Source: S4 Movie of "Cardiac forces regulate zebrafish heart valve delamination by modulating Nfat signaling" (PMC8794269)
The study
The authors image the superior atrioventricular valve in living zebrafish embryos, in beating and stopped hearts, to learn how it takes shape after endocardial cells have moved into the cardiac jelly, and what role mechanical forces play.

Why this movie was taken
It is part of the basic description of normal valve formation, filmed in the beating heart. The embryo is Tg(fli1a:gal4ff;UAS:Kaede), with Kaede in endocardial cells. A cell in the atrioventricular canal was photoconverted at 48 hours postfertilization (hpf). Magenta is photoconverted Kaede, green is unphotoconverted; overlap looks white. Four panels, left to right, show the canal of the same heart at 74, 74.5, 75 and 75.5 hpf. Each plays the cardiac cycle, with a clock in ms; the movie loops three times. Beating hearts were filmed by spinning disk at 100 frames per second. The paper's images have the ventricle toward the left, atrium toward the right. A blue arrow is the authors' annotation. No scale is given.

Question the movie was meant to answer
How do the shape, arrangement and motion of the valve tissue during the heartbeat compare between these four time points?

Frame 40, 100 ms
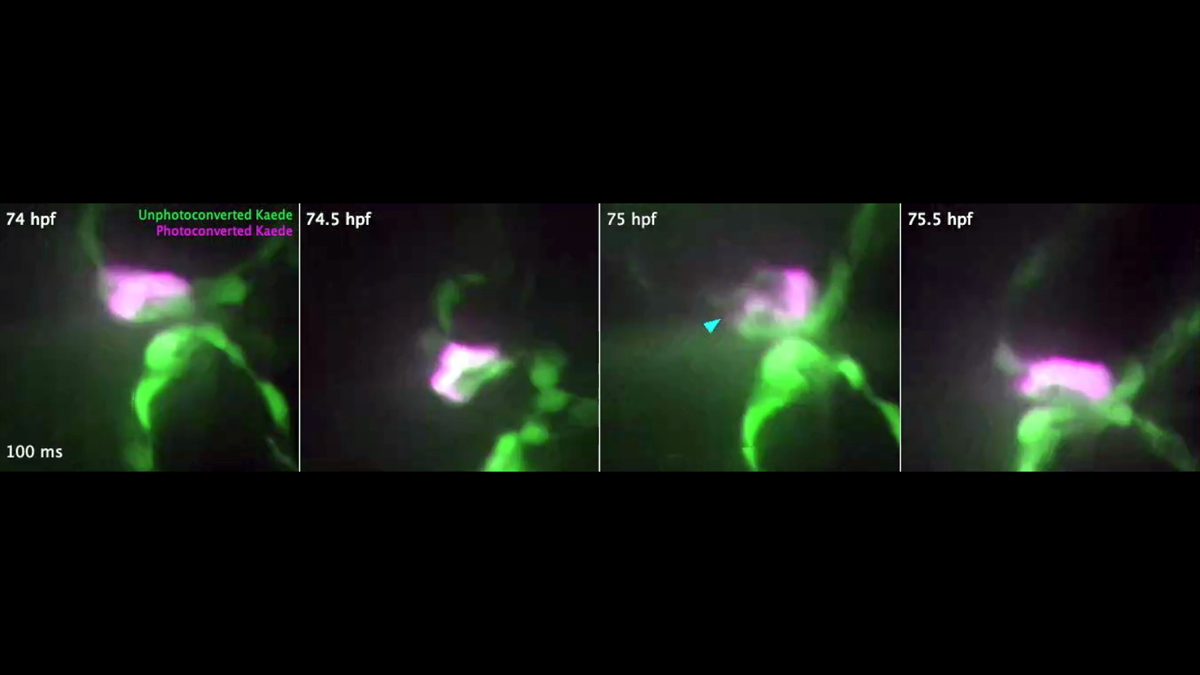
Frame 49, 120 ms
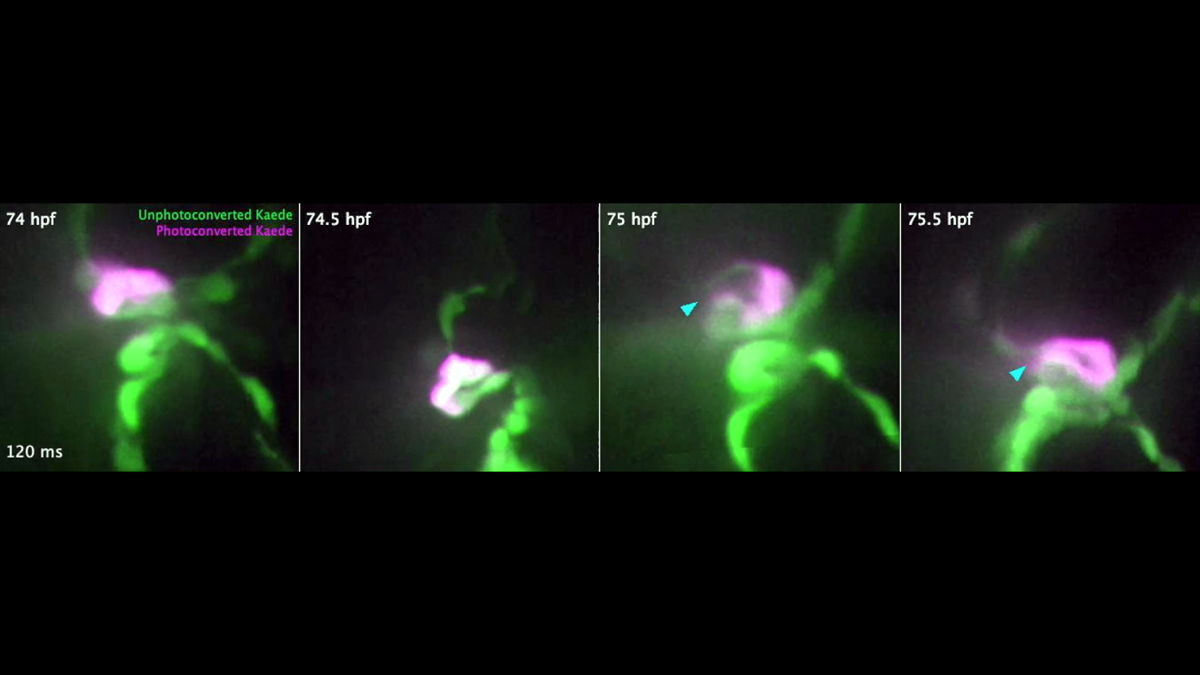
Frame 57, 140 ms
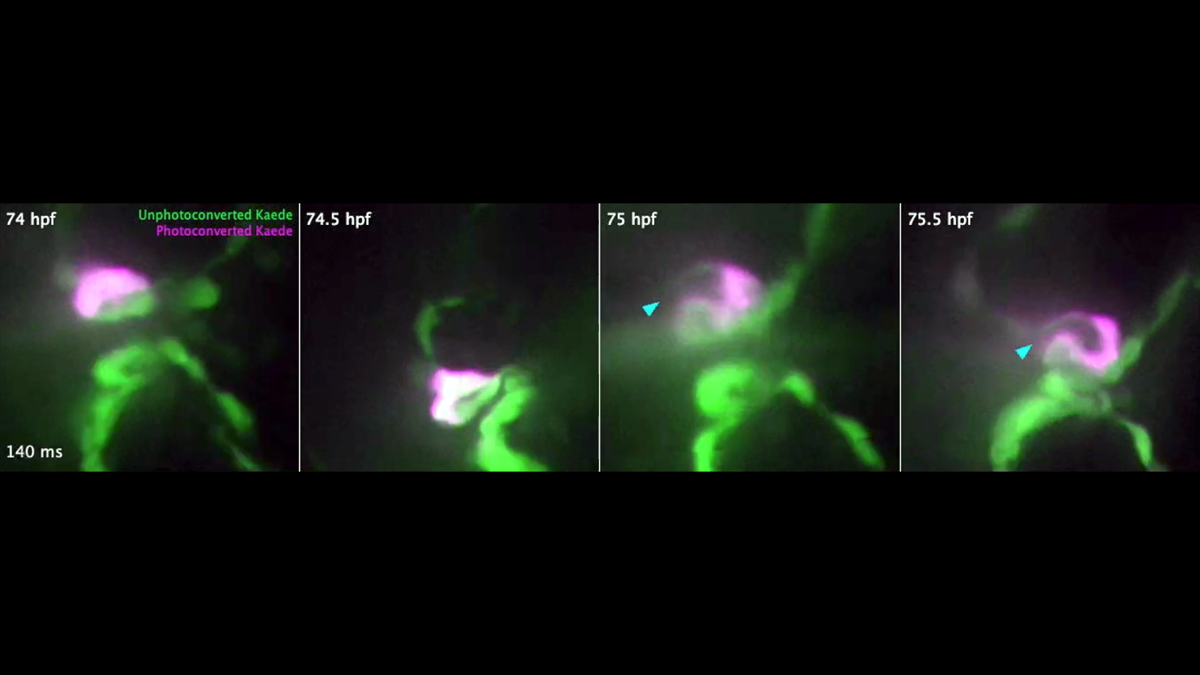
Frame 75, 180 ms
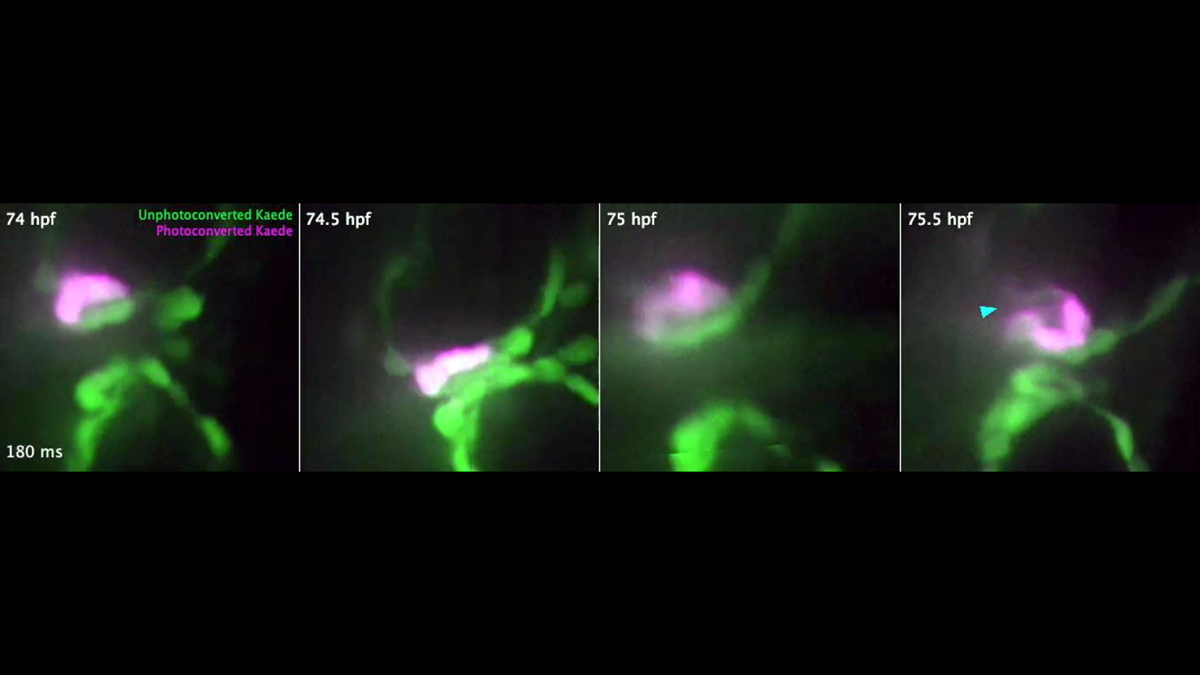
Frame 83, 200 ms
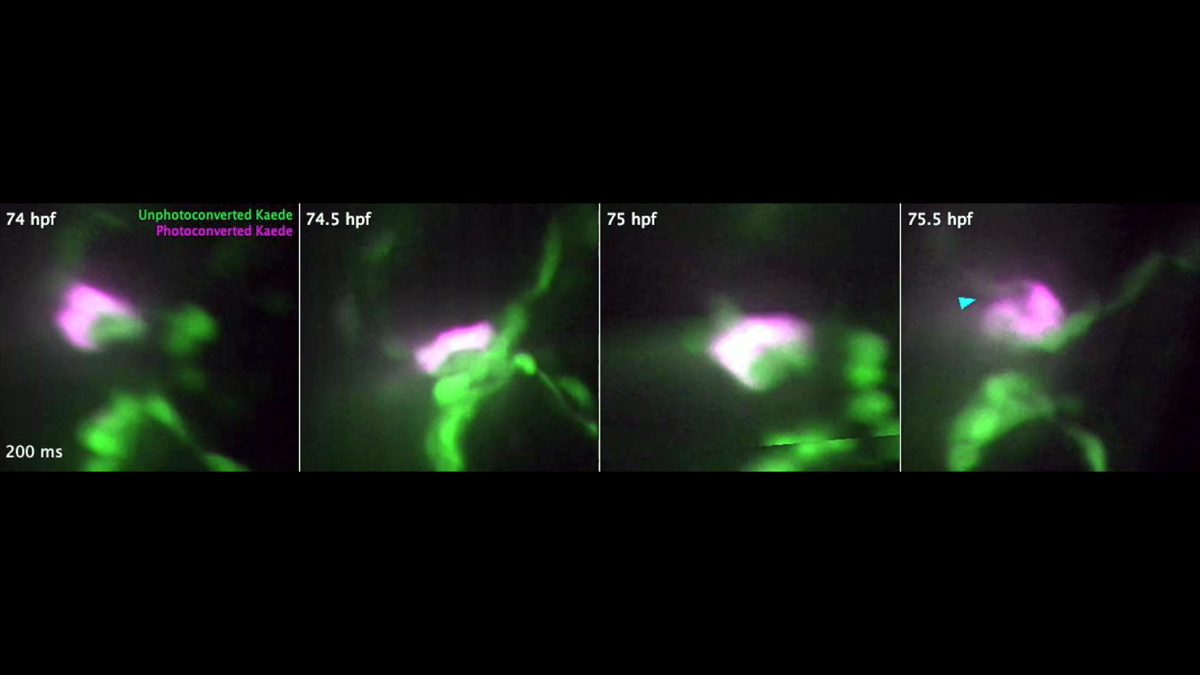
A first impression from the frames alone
The hollow between leaflet and canal wall is phase-locked, opening in the sealed canal before the walls part. Seen: at 75 hpf the hollow is open at 90 ms and a gap to the inferior wall is clear only at 110-120 ms. At 75.5 hpf it is open at 120 ms, and the walls part after about 150 ms. If the two recordings are aligned by the swing toward the atrium (about 190 ms at 75 hpf, about 10 or 230 ms at 75.5 hpf; offset about 40 ms), hollow onset, wall parting and hollow loss all roughly coincide. In both it is gone or unresolved before or during the next swing. Background and arrow explain that a space exists, but not why it gapes for only part of the beat. Inference: ventricular pressure late in closure may push fluid into a mouth facing the ventricle, so the young leaflet may be loaded from behind before it can move freely. Elastic recoil as load falls would also fit.

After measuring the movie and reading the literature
Space behind young heart valve opens during closure
In three zebrafish embryos a space behind the newly formed heart valve leaflet was visible while the valve was shut in 7 of 7 closures, mostly as the source paper's own single frames already show; what drives it was not tested.

When the heart valve of a three-day zebrafish first splits from its cushion, a space appears between leaflet and canal wall. The first reader noticed that it is visible for only part of the beat and opens before the two sides of the canal separate. What causes this cannot be tested here: no movie measures pressure or the volume of the space through the beat.

The timing itself is there. At 75 hpf the hollow appears at 80-90 ms and the gap to the opposite wall opens gradually from about 110 ms. At 75.5 hpf the times are 120 and about 150 ms. The hollow outlasts parting by about 50 ms, so its loss does not coincide with parting. The 74 and 74.5 hpf panels show no equivalent. The movie is one cycle played three times. At 75 hpf the onset coincides with abrupt dimming, so a change of plane may contribute, and my automatic hollow score failed its control. Onsets are visual readings.

Multi-beat movies add five closures. In the 80 hpf control (S7, 3 of 3) and the 76 hpf sham heart (S6, 2 of 2) the space appears 10-20 ms after closure and lasts through it. That makes 7 of 7 closures in three embryos. Tracer in the space is in the ventricular range, although it dipped without explanation at S7 frames 40-43. In S7 the space opens when the walls are nearly closest, which favours filling from the ventricle over pulling by the wall, in one embryo. An undelaminated mutant shows no space in the frames sampled.

Evidence against simple filling: S4 opens 40-60 ms after contact, and in S3 (72 hpf) a pocket grows as the walls separate from about 49 to 71 pixels, as release of compression would give. But a similar pocket lies in planes where the authors report contact, so it may be a cell.

The central point is already in the source paper. Figure 1E contrasts a folded leaflet with a gap in the closed valve, and its legend says the leaflet touches the opposite valve in the 75 and 75.5 hpf panels that show the gap; those frames were chosen as 'least compressed'. The millisecond order was not found in the passages searched. Fluid behind a closed valve is expected mechanics.

A lead remains: the delay may shorten as the leaflet matures. Phase-resolved volumes of one embryo from 74 to 80 hpf would settle it.

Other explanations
1. Release of compression or elastic recoil (about 20% as main cause; a larger share possible in just-split leaflets). For: in S3, x=232, wall separation rises from 48-51 to 71 px while the dip rises 0.12 (f26), 0.27, 0.46, 0.53 (f30); repeated next beat, 0.12 to 0.47. The authors call the gap frames 'least compressed'. Against: S7 opens near minimum separation. Also the S3 round pocket appears at z=26-30 um, where the authors report contact, so it may be a cell outline; and the x=222 column tracked inconsistently and did not give the same clean rise.
2. A constant space entering and leaving the plane (about 12%, and a likely contributor at 75 hpf). For: abrupt dimming at 75 hpf; S3 stack has gap at 32-38 um, contact at 22-30 um. Against: smooth opening at 75.5 hpf; both layers stay visible while the S7 hollow narrows. Phase-resolved volumes are needed and not available.
3. Saturation or blur hiding the hollow at other phases (under 5% as main cause). High-gamma and green-only views show no equivalent hollow just before onset, but clipped pixels limit this.
4. Looping or stitching artefact (under 3%): streaks lie at the lower panel edge, and multi-beat movies repeat the event.

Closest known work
Nearest: PMC8794269 (opened, searched) - same movie, gap, open/closed contrast, and contact with the inferior valve; what is left is only the millisecond order and the lag after closure. PMC13025464 (opened, searched): 2026 review of leaflet formation; says strain and stress on valve cells still need modelling; no within-beat time course in the passages read. PMC6858381 (opened, searched for valve): phase-locked zebrafish heart imaging; hits only in its references, including Scherz 2008 and Pestel 2016, which I did not read and which may contain this timing. PMC4894956 (klf2a) and PMC11095463 (egr3): abstract openings only, not opened.

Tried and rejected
Automatic hollow score in S4: failed its control. Ventricular outline by convex hull: S7 usable for order of events, S3 and S6 with outliers. S3 as proof of late lumen opening: rejected after the z-stack. S3 tracer ROI fell on green tissue (hollow R 91-116, G 133-151, ventricle R 162-177), so it neither supports nor tests filling. Three S4 loops as three beats: rejected, same frames. S8/S9 sampled every third frame over about 1.5 beats only. Jelly tracer level: not measured.

